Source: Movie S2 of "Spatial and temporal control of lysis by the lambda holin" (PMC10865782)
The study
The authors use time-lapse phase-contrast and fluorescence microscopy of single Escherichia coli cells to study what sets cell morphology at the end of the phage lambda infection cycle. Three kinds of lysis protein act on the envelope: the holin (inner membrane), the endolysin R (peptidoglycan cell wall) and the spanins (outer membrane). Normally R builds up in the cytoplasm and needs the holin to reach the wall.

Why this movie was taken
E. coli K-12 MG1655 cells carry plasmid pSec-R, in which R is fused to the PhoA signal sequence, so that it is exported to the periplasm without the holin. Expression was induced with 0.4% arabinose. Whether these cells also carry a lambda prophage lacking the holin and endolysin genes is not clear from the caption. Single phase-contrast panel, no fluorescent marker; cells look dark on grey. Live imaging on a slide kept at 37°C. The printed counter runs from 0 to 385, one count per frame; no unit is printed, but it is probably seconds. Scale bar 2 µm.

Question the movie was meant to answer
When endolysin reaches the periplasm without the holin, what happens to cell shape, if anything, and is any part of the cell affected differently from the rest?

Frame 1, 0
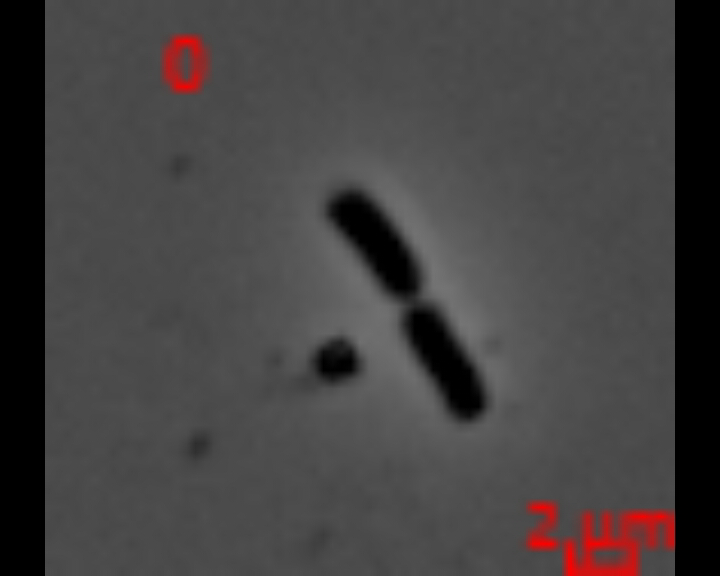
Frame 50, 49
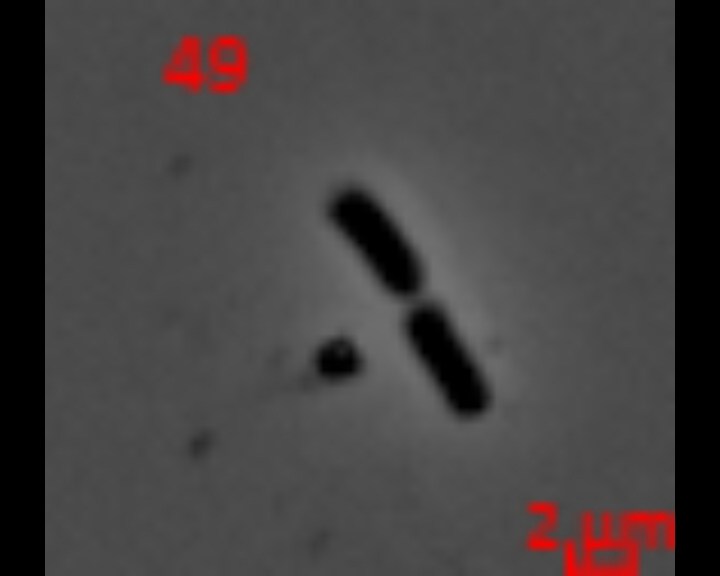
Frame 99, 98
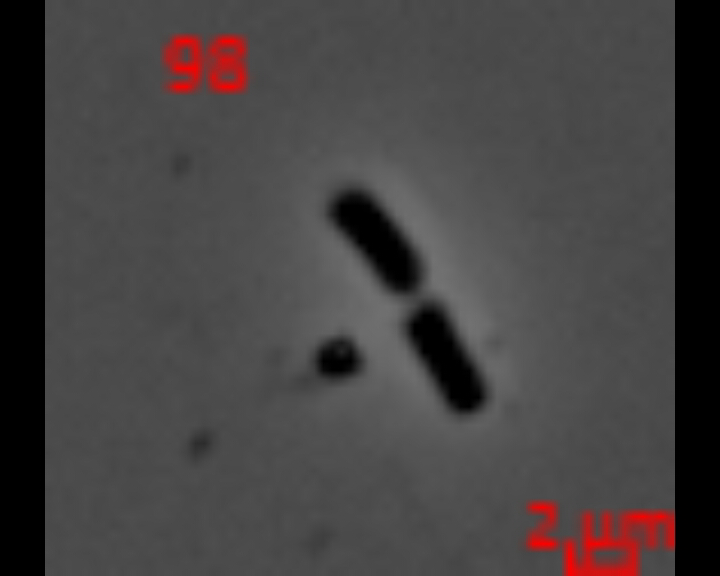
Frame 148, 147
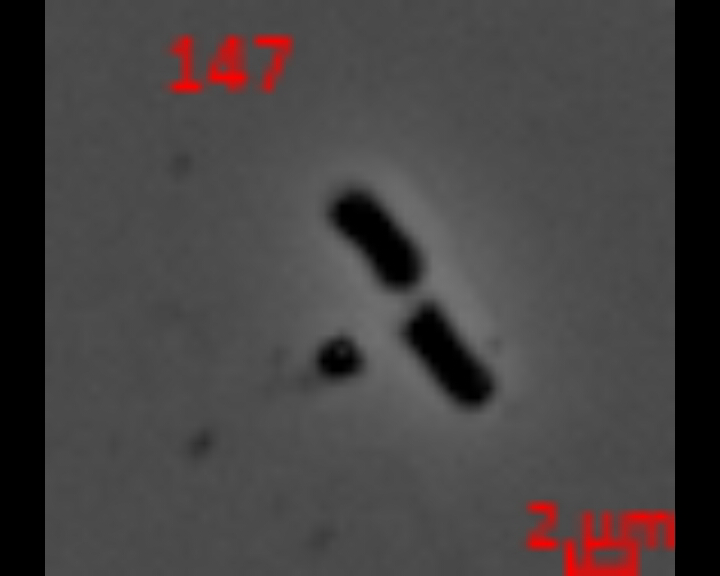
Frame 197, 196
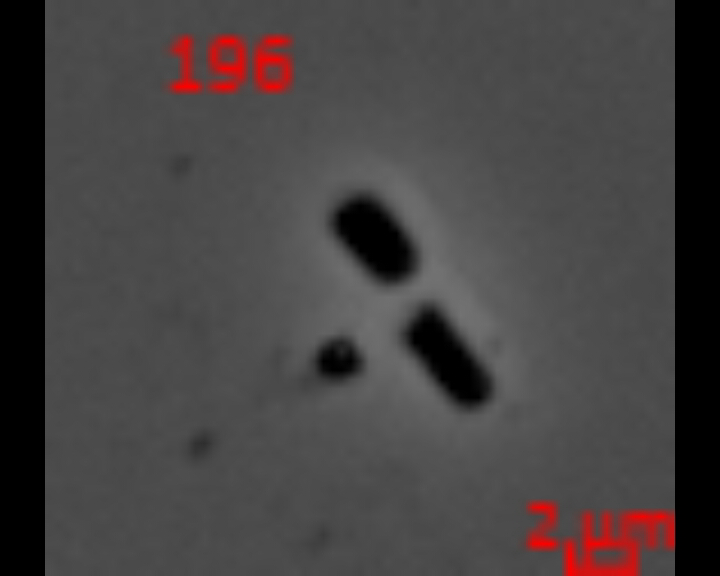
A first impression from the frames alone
Each cell shortens or swings around one nearly stationary end, and that same end later flattens and dents. Seen: the farther cell's outer pole keeps almost the same place from rod to spheroid, while its junction-side pole retracts through most of the lost length. The outer pole is the end that later becomes concave. The neighbour's transient swing near clock 98-121 also turns roughly about its junction-side end, the end that later stays flat, although its ends retract more evenly. Established: a free cell losing wall restraint should draw in both ends about its centre unless drag or adhesion differs. Inference: one end of each cell may be held to the slide or by an envelope contact. The dent would then be the cell body rounding away from a held patch, not a chemically resistant pole. The notes list attachment as an alternative but do not use the immobility of this end as evidence.

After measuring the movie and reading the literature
Rounding bacteria: the dent needs no held end
When a secreted phage enzyme digests the walls of two touching E. coli cells, one of the two draws in its ends unevenly, but no end stays put, and in a related cell that really is held at one end the dent forms at the opposite, moving end.

Endolysin exported without the holin makes these E. coli shorten and round over about 300 counts. The reader proposed that each cell is held at one end, which hardly moves, serves as a pivot, and later dents because the body rounds away from it. As written this holds in 0 of 2 cells. The tests that would settle attachment, contact imaging and many pSec-R cells, cannot be run on these files.

One cell does shorten unevenly. The farther cell's outer pole gave 28% of the lost length to clock 176 and 38% overall, whichever speck is used for drift. That pole later turned concave, before the focus jump. So the weak form, that the later-dented end moves less, holds in 1 of 2 cells. But the pole still travelled 0.60 µm, and while flattening it moved as fast as the opposite end. In the neighbour the blunt end moved slightly more than the other (27.0 against 22.3 px), its quiet early end was the other one, and its clear dent appears only after refocusing.

The pivot idea fits only the small jitter before clock 95, which hinges near the junction. In the named swing the pivot is near the cell centre and the junction end moves further sideways. A sister link that gives way is a reasonable reading, not a tested one.

Movie S8 supplies the missing case, a cell plainly held at one end. Before conversion its lower end is steady to 1.3 px in x while the upper end swings with an SD of 51.5 px. When the wall goes, the upper end runs in by about 4.5 µm and becomes concave; the held end stays round. In Movie S1 the notched end also moved most, and in Movie S4 an unevenly shrinking cell became a smooth sphere. These are other genotypes with holin-released endolysin, so they test the mechanics, not pSec-R cells.

The paper calls pSec-R conversion isotropic. Its Fig. 2C cell leaves its neighbour and becomes box-shaped with blunt ends. Cells lay between plain glass surfaces, where unequal drag needs no new biology. Why a pole dents remains untested: a pale cap over the concave end in Movie S8 suggests cytoplasm drawing back under surplus envelope, but no clear cap was found in the main movie.

Verdict: uneven retraction in one of two cells; stationary end and main pivot refuted; link to the dent not supported.

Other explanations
1. One end held to the glass, the dent forming by rounding away from it (the reader): about 7%. For: share 0.28 early in the upper cell, a near-fixed shoulder, the early hinge at the junction in the neighbour. Against: 0.60 µm movement of the dented pole; the blunt end moves more in the neighbour; opposite result at a truly held end in S8 and in S1. A hold on a broad patch of the lower surface cannot be seen in phase contrast.
2. A tougher pole cap that both moves less and folds inward: about 13%. For: concavity limited to one pole per cell. Against: no label, and the neighbour's blunt pole is not slow.
3. Optics or focus: small for the upper cell (concave over 40 counts before the focus loss), large for the neighbour's dent. Both dents face the same side of the image, so uneven illumination or halo is not excluded with two cells: about 5% as the whole cause.
4. Stage drift: excluded for the upper-cell asymmetry.

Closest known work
Nearest: PMC10865782 (source, opened): same cells, same rod-to-sphere change, called uniform; differs in having no end-by-end tracking and no mention of a dent. PMC2818839 (passages opened): arrangement of E. coli sisters depends on the surface and perhaps on an elastic link between them; similar to the early hinge, but growing cells on gel. PMC7991099 (passages opened): wall-deficient E. coli under a ceiling, where confinement sets the shape; drug treatment over hours. PMC10127604 (abstract only): prey cells with uncut septum do not round fully, so local wall remnants can shape a rounding cell. Left as new: only an uneven retraction in one pSec-R cell, too little for a finding.

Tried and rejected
Drift as the cause of the asymmetry (four specks and no correction agree). Thresholds 30 and 40 agree; 50 failed for the upper cell, giving no values. Junction as pivot of the main swing (true only of the jitter before clock 95). First tracking of S1 clip 2 used a cut-off box and failed; redone in a check. Neighbour shoulder positions before frame 99 are unreliable. S8 has no debris for drift correction; its lower end is steady to 1.3 px in x before conversion, and its late tip positions (after about frame 160) are unreliable because the cell is round. A pale cap in the main movie's dent: not clear. Nine literature searches found nothing on held poles in endolysin rounding.

